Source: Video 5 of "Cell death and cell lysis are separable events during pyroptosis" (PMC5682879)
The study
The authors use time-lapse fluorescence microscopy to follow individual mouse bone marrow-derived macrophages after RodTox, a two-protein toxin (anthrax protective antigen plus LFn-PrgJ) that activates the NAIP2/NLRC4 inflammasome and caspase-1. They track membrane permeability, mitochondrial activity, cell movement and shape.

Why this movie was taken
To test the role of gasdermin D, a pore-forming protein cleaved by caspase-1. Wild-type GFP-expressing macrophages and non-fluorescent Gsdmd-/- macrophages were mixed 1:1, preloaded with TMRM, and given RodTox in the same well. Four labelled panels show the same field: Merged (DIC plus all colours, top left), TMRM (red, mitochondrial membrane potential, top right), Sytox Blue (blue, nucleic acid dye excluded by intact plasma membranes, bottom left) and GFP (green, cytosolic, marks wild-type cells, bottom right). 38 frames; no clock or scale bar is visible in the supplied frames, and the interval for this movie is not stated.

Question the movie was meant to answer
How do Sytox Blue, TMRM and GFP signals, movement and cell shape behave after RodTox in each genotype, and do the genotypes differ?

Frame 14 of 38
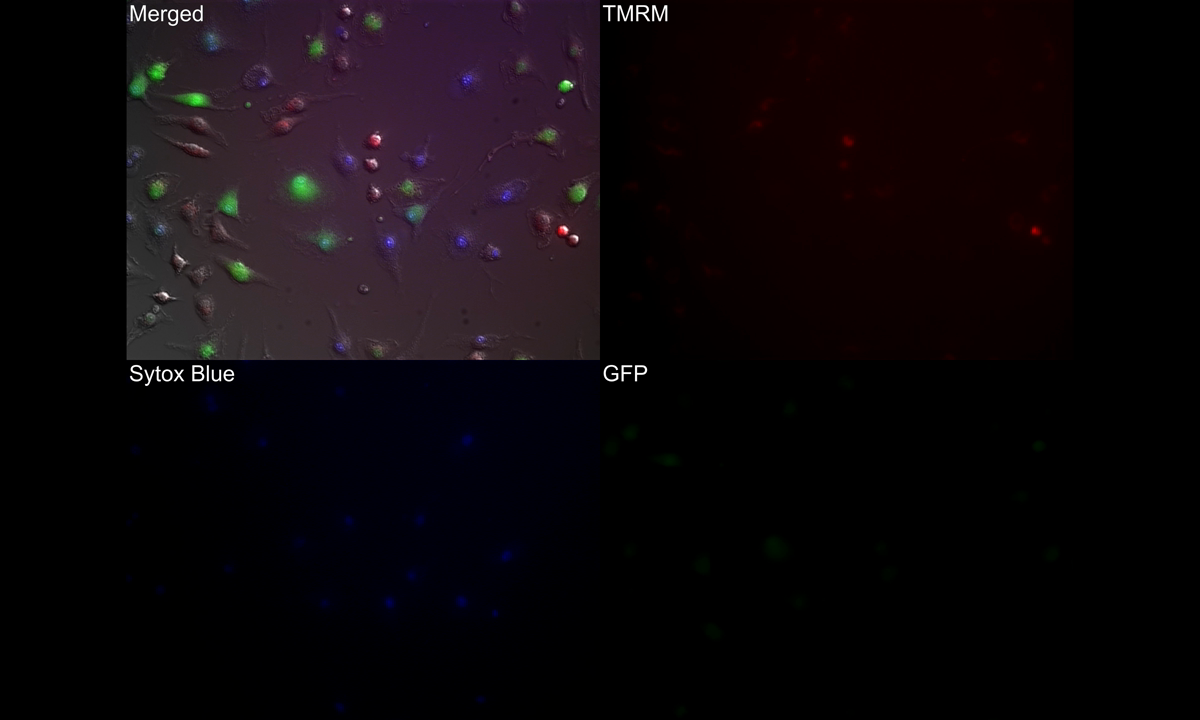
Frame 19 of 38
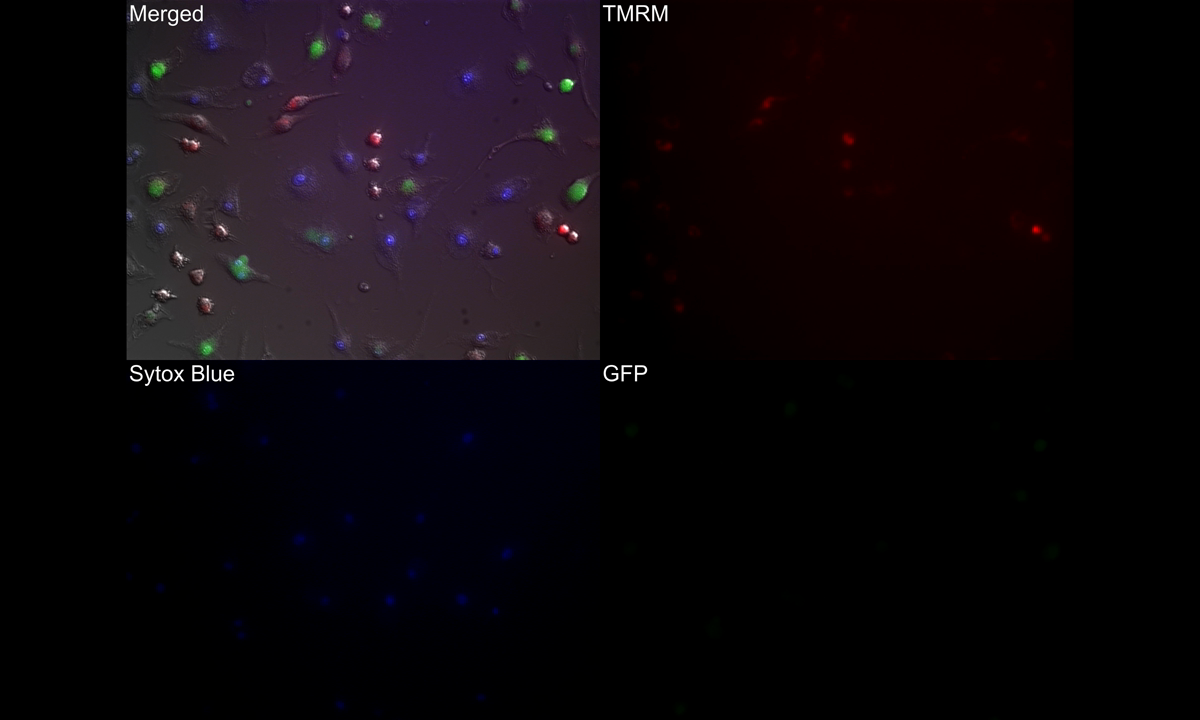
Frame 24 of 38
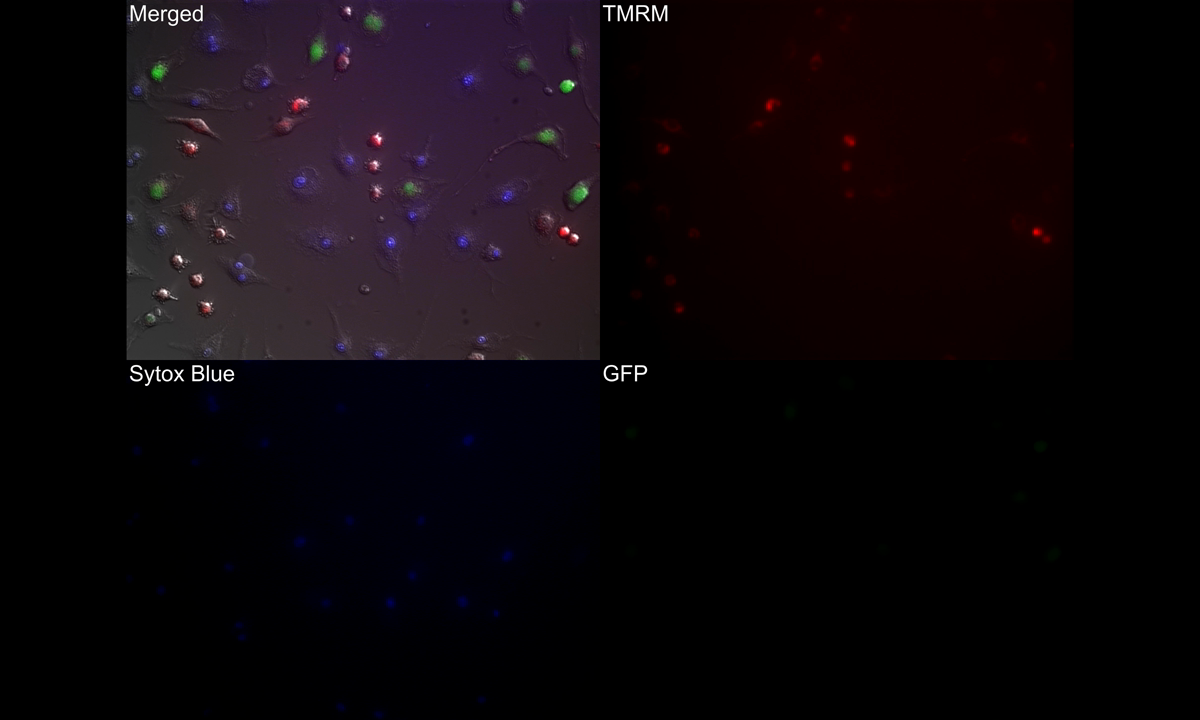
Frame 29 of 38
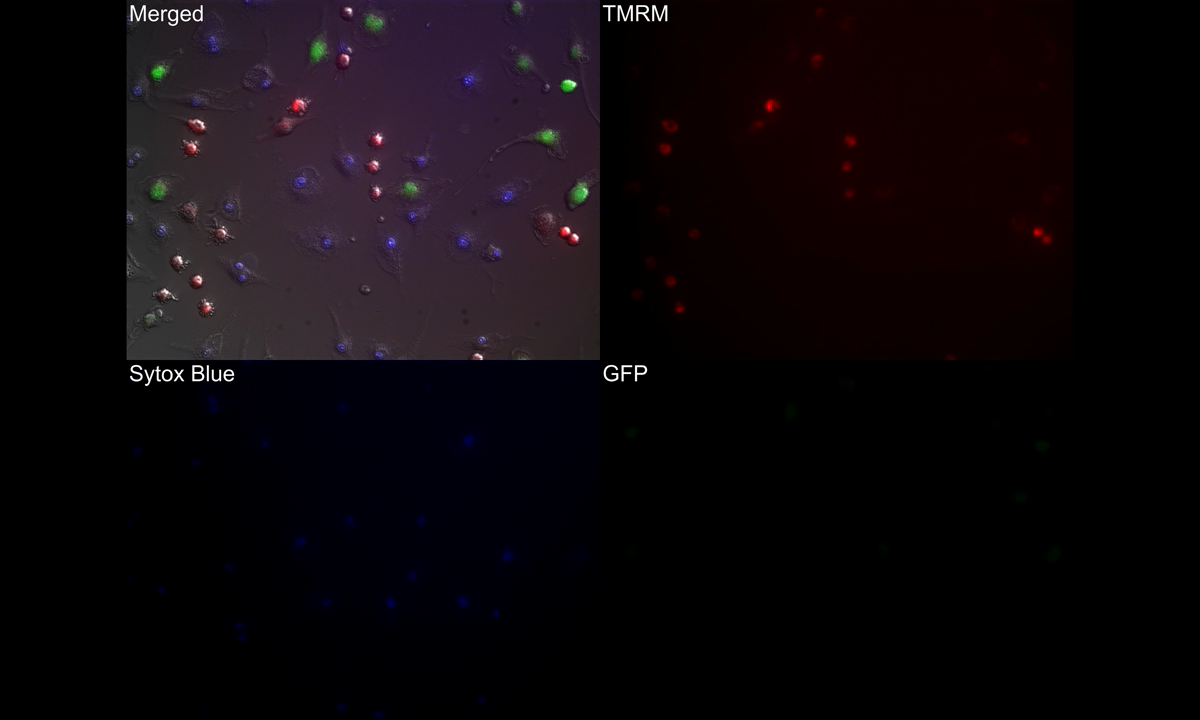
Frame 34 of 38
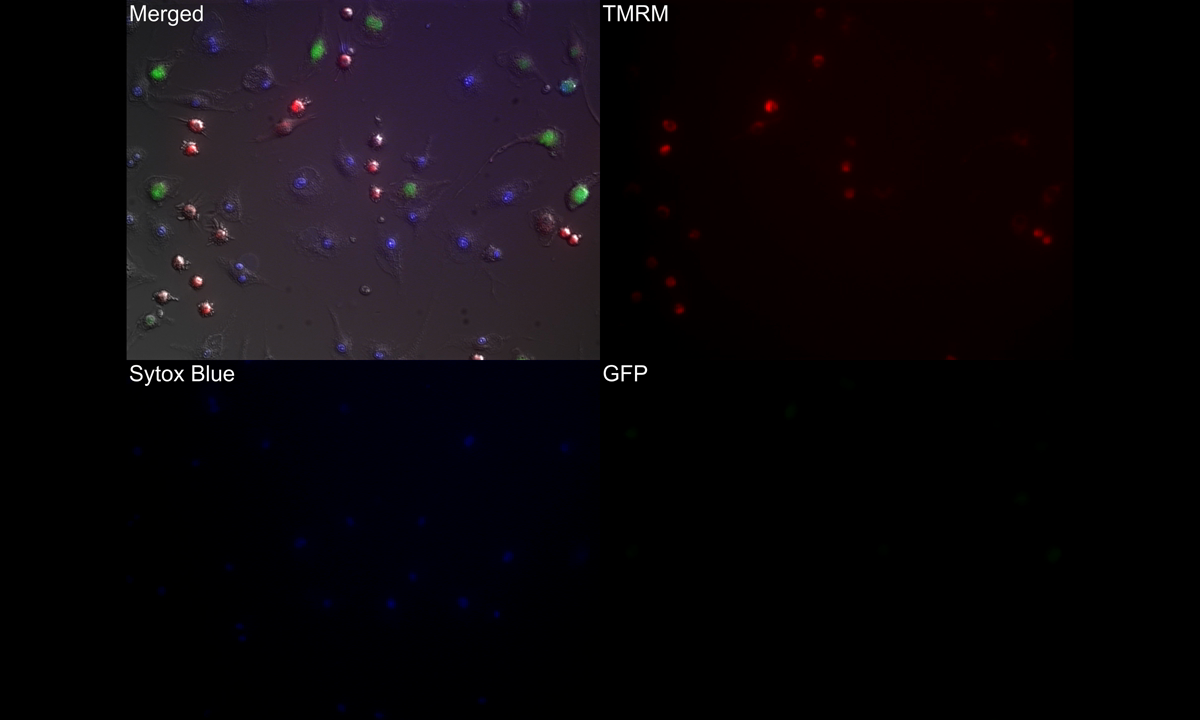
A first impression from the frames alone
One wild-type cell depolarises, keeps its GFP, then regains TMRM while a diffuse Sytox-channel haze grows. Seen: per the notes TMRM drops to about a third, returns to its starting level by frame 34 and exceeds it by 38. GFP stays bright and no strong nuclear Sytox appears. In every other closely followed wild-type cell, depolarisation ends in dye entry. Inference: this could be sublytic gasdermin D pores that were removed, or mitochondrial depolarisation that reversed without pores. The haze without nuclear staining is odd for a DNA dye and could be slow leakage, cytoplasmic RNA or mitochondrial DNA binding, or autofluorescence. The cell also looks more compact with a bright DIC edge late on, so greater thickness may inflate the TMRM recovery and the haze.

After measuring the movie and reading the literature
One poisoned macrophage regains its mitochondrial charge
After the inflammasome trigger, one normal macrophage (1 of 7 still green near the end of one film) lost most of its mitochondrial dye and then regained it while a blue dead-cell-stain signal slowly grew; the cause is untested.

What is missing comes first. This is one cell in one film. No pore reporter, second dye, no-dye control or raw image is available, none of three other movies opened has a TMRM panel, and filming ends while the blue signal is still rising. Cause and survival are therefore untested.

The observation itself holds. The authors treat loss of movement and of mitochondrial potential as death. In one green wild-type cell at the right edge, the TMRM crescent fades from frame 11, reaches 12-17% of its starting sum at frames 16-21 and comes back, at every radius from 6 to 18 pixels. GFP stays flat, and a broad haze grows in the Sytox panel from about frame 18. None of six other GFP-retaining cells does this, though only four can be judged for haze. None of 19 permeabilised cells regained its starting TMRM, but five had partial late aperture values and only two of these were checked in images.

The exact recovery is less secure. Background steps down at frames 28-31 as the corrected signal jumps; without subtraction the mean returns to its pre-loss level only by frame 38. The overshoot may be geometry or processing. Bleed-through and spill are unlikely: the cell's own GFP is flat, and neighbouring knockouts lose TMRM as it gains.

I favour limited membrane leakage with a reversible loss of potential, at about 40%. The cell can make gasdermin pores, and TMRM responds to plasma-membrane as well as mitochondrial potential (established knowledge). Timing speaks against a simple version: TMRM half-loss precedes Sytox by 16 frames on the criterion that puts 16 of 17 permeabilised cells within two frames. Some knockouts also dip, to about 45-57%, before their TMRM rises, so an apoptosis-like contraction is a serious rival, as are a mitochondrial event without pores and blue autofluorescence. The cell stops ruffling near the trough and I could not show that it restarts.

The paper does not show this. Figures 5 and 6a are averages, Figure 6b gives single traces for knockouts only, and Figure 6c shows another cell. Supplements S1 and S2, read as text, contain no TMRM.

The nearest work opened is PMC6294780, with single-cell TMRM loss in the same cell type; PMC12501301 shows reversible gasdermin permeability. What remains new is a single wild-type cell whose TMRM returns under continued exposure. It is an exception worth repeating, not evidence that inflammasome-triggered macrophages generally recover.

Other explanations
1. Apoptosis-like contraction as in Gsdmd-/- cells, about 25%. For: late compaction and rising TMRM match knockouts, at least two of which dip to about 45-57% first; apoptotic caspases are active in wild-type pyroptotic macrophages (PMC7408007). Against: the target's loss is deeper, it shows no blebs, and 7 of 8 knockouts away from the clipped edge have no haze; the eighth, (218,58), is weak and unresolved.
2. Gasdermin-independent mitochondrial depolarisation and recovery (permeability transition, calcium load), leakage secondary, about 20%. For: TMRM falls well before the haze. Against: no direct evidence.
3. Blue haze is autofluorescence such as NAD(P)H, about 15%. For: slow, diffuse, rises with repolarisation. Against: absent in 0-of-4 informative GFP retainers and at baseline. Needs a no-dye control. This would leave TMRM recovery but remove leakage.
4. Thickness, focus or background subtraction: cannot make the loss and return of the crescent with GFP flat, but can explain the overshoot and part of the haze.
5. Bleed-through: unlikely. The target's own GFP is flat while blue rises; similar GFP cells in the unclipped area, (421,138) and (190,50), stay at or below 1.7. The brightest GFP cell, (30,73), is not a valid control because blue is clipped there. Knockout (168,106) with TMRM above 50 has blue at most 1.8.
6. Neighbour spill: unlikely. The adjoining knockout (437,233) loses TMRM, 40.7 to 3.8, as the target gains, and has blue below 1.

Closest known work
Nearest opened: PMC6294780 (passages). Same: single-cell TMRM in mouse BMDMs, including FlaTox/NLRC4; loss precedes lysis. Differs: passages describe loss towards lysis, none recovery; its supplemental single-cell plots were not seen, so a recovering trace there is not excluded.
PMC12501301 (opened, passages): reversible N-GSDMD permeability with ALIX in THP-1 cells. Differs: stimulus washed out, population assays; passages read give no mitochondrial recovery.
PMC8748731 (opened, passages): gasdermin D pores open and close. Differs: no mitochondrial readout in passages read.
PMC7408007 (opened, passages): apoptotic caspases in wild-type pyroptotic macrophages; supports rival 1.
PMC4244163 (not opened, abstract): reversible TMRM loss from transient permeability transition in myotubes.
PMC9592600, PMC9622947 (not opened, abstracts): ESCRT-III repair of gasdermin pores.
Left as new: TMRM recovery, alongside a rising Sytox-channel signal, in one gasdermin-competent cell still exposed to the trigger.

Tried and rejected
Drift, aperture choice, bleed-through and neighbour spill were tested and do not explain the loss and return.
Recovery in permeabilised cells (68,98) and (112,270): aperture values rise, images show no crescent. (84,40), (134,76), (293,160) not image-checked.
Round tdTomato cell in Video 1: strong Sytox, later fades; a different event.
Renewed ruffling: not supported. The motion index falls from 7.5 to 4.2 and stays low, between live (about 6-7) and dead (about 3) cells.
Withdrawn from my first draft: (30,73) as a bleed-through control, since blue is clipped there; the claim that knockouts never dip first; the count of 18 permeabilised cells, which is 19.

